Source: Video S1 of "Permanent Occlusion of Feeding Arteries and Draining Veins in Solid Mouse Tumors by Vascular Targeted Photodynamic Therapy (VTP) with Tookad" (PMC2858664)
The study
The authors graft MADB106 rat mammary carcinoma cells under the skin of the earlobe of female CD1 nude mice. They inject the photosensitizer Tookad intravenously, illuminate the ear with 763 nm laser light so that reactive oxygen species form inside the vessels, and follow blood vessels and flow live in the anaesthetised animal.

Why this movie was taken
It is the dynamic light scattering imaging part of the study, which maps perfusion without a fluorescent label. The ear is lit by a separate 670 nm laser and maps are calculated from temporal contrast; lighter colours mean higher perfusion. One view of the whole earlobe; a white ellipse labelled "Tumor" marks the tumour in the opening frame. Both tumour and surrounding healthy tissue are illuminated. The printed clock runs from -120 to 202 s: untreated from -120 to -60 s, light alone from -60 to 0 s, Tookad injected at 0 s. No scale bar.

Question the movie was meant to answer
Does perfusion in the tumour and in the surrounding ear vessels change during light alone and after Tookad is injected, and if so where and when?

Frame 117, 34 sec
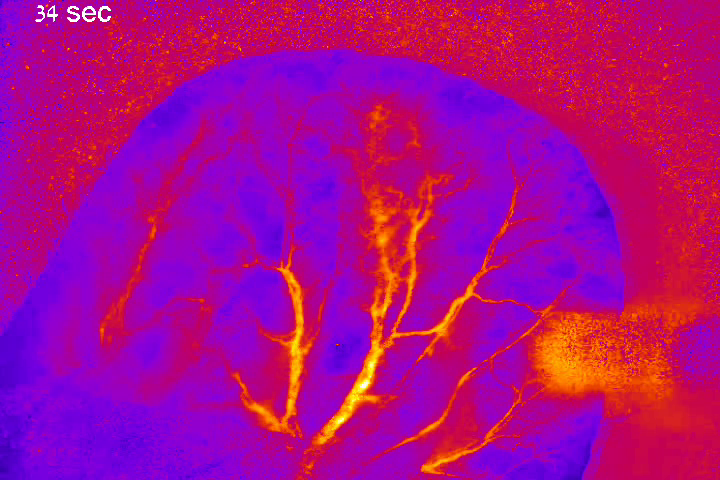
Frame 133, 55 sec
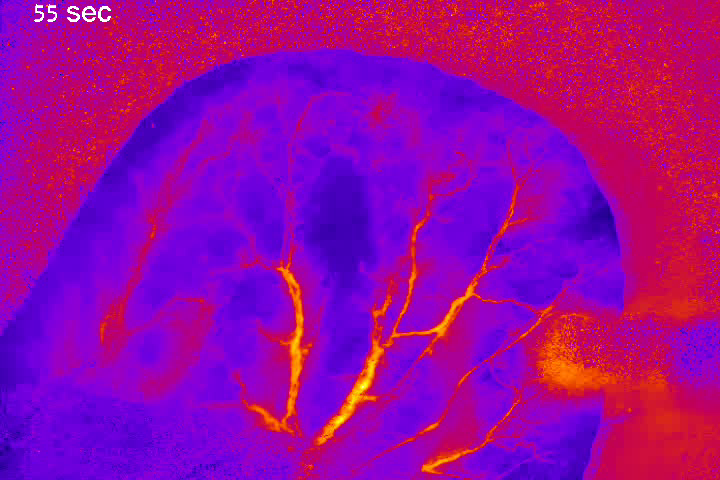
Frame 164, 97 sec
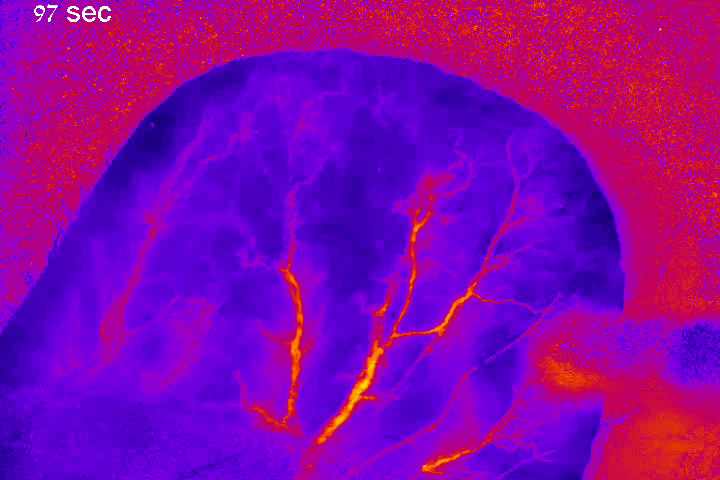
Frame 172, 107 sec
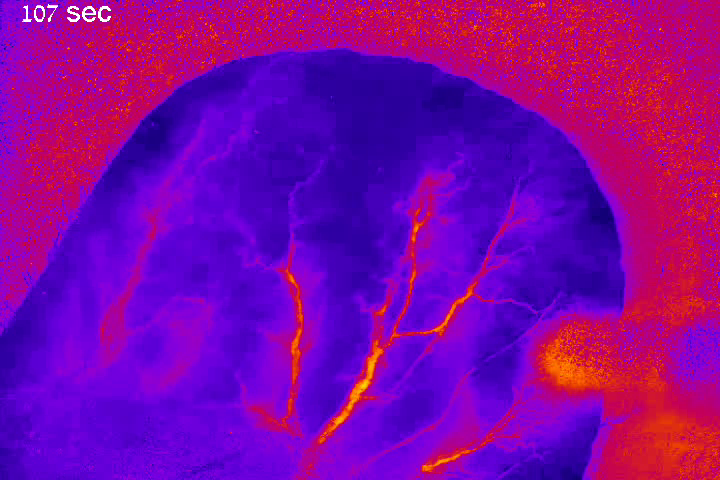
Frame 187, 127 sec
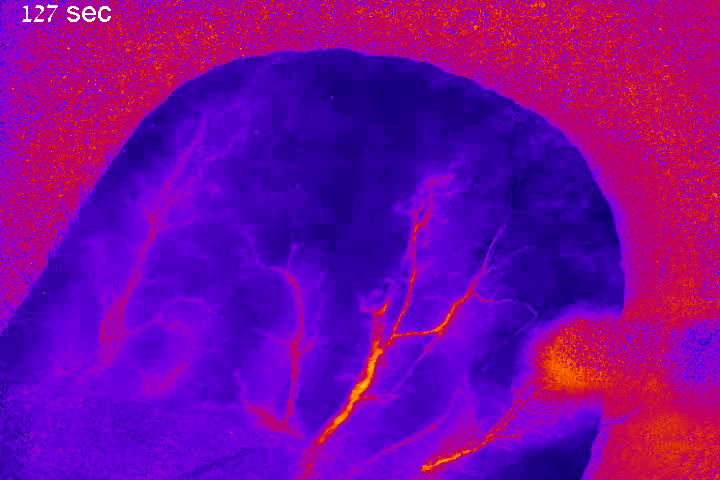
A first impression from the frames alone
A collateral from the healthy tree may feed the tumour's far pole after its main bed fails. Seen: as the tumour bed collapses (45-55 s), a thin arc becomes traceable from the central tree's outer line toward the tumour tip. There a small star-shaped tuft outlasts the bed below it by roughly 30 s. The tuft fades over about 73-91 s and the arc is gone by about 107 s. The arc is not distinct at 3 s. Known: tumours can draw on neighbouring vessels, and pre-existing anastomoses open when the main supply resistance rises. Inference: the tumour has a second, healthy-side connection, recruited or unmasked by shutdown. Such a connection could keep a viable rim alive after incomplete VTP. The notes mention the end loop but not a tumour connection.

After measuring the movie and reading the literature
Ear-tip vessel not shown to feed tumour
In one treated mouse ear, a thin vessel near the tumour's tip was already visible before blood flow failed and never brightened afterwards, and although the tumour's tip lost flow about 25 seconds later than its base, no link between the two could be shown.

The first reader saw a thin arc reach from the healthy central tree toward a small tuft at the tumour's far pole while the bed shut down, and proposed a collateral feeding that pole. This is one arc in one ear. The decisive test, tracing labelled blood through a join, cannot be done here.

Both structures are real. With colours converted back to one index, the arc keeps its course and the ear does not drift. The tuft reaches half of its fall at 73 s, the lower bed at 44 s. Across 22 tumour patches the fall runs from base to tip, from about 46 to 74 s.

The collateral story is not supported. The arc is already distinct at 3 s, having emerged during light alone. After Tookad its signal only falls, from 91.6 at 3 s to 72.8 at 59 s. No pixel in the arc or tuft region rises by more than 8 units, though the same test finds thousands elsewhere. By the reader's own criterion, recruitment fails, within the limits of a non-linear index.

A join is not shown. A straight-ridge search across the gap does no better than ordinary ear positions, while the neighbouring arc segment stands out clearly. The tuft's most durable sides do not face the arc, the arc outlasts the tuft, and the stem leading to the arc fades before it.

One measurement went against my simpler reading. I first thought that every thin vessel gains contrast as haze fades. None of 13 or 14 automatically found healthy segments gained 4 units or more, while arc segments gained 3.2 to 6.2. So the arc is unusual: its signal holds up well, at the top of the ordinary range, while its flanks fade faster. Why is untested, and this keeps a pre-existing join alive as a minority reading.

The late tuft is less unusual. Of 77 ear-tip patches outside the tumour, 32 lasted to 73 s or later. I infer that the tumour's far end failed on the schedule of ear-tip tissue, but matching times do not prove a shared cause, and the tuft is brighter than its surroundings.

The paper says tumour perfusion ceased towards the end of the first minute and mentions neither structure, though its 60 s panel shows the tuft. Tumour edges outlasting cores are known after other vascular treatments. What remains new is small: in this ear, shutdown ran base to tip over about 25 s.

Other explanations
1. A pre-existing, unrecruited join supplies the tuft (about 18%).
 - For: the arc points at the tuft, both outlast the bed, and the arc's contrast gain is unusual. A short vessel near (325-360,150) lies between tree and tumour edge from the start.
 - Against: no ridge in the gap above chance. The tuft's longest-lasting sectors face up and right (82, 77 s), not the arc (69-73 s). The arc's far part (half-time 98 s) outlasts the tuft (73 s). The stem that should feed the arc fades first (contrast 4.9 against 10.9 at 87 s).

2. Collateral recruited by shutdown (about 5%).
 - For: contrast gain exceptional among 13-14 segments.
 - Against: absolute signal never rises. The index is not linear in flow, so redistribution within a general fall is not strictly excluded.

3. The arc is a draining vein (about 5% as the explanation of its late contrast; its vessel type is otherwise unknown). The paper reports reversed flow in draining veins; direction is unreadable here.

4. Codec or colour artefact (about 2%). Blocky flanks after 50 s may exaggerate sharpness, but the arc keeps its course in successive key-like frames without drift.

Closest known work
Nearest, opened (passages): PMC3583184. After the vascular disrupting drug OXi4503 a thin tumour rim survives with patent vessels; closeness to host vessels was the first explanation, vessel maturity is offered instead. Same: tumour edge outlasts core. Differs: liver metastases, drug, lasting survival rather than about 25 s.

PMC3608732 (opened, passages): after electrochemotherapy only a few peripheral tumour vessels were perfused while surrounding vessels stayed functional. Same pattern, other treatment; no feeding arc in the passages read.

PMC2858664 (source, opened): same movie; does not describe the arc, the tuft or the base-to-tip order.

PMC4941252 and PMC3356280: listed in search, not opened.

Seven searches gave no title or opening describing collateral recruitment into a tumour during PDT. Left as new: only the seconds-scale base-to-tip order in one ear.

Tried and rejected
- My first version said the arc's contrast gain was shared by other thin vessels. The wider count (0 of 13 and 0 of 14 gain 4 or more) does not support this; claim withdrawn.
- Arc values before -110 s rejected: the printed 'Tumor' label overlies the arc.
- 'Arc limb' numbers in a check used a straight line that missed the curved vessel; ignored.
- The gap test takes only straight paths; a tortuous or deeper link would be missed. Its random null includes real vessels, so it is conservative.
- S2-S4 and S6 cannot test this anatomy.

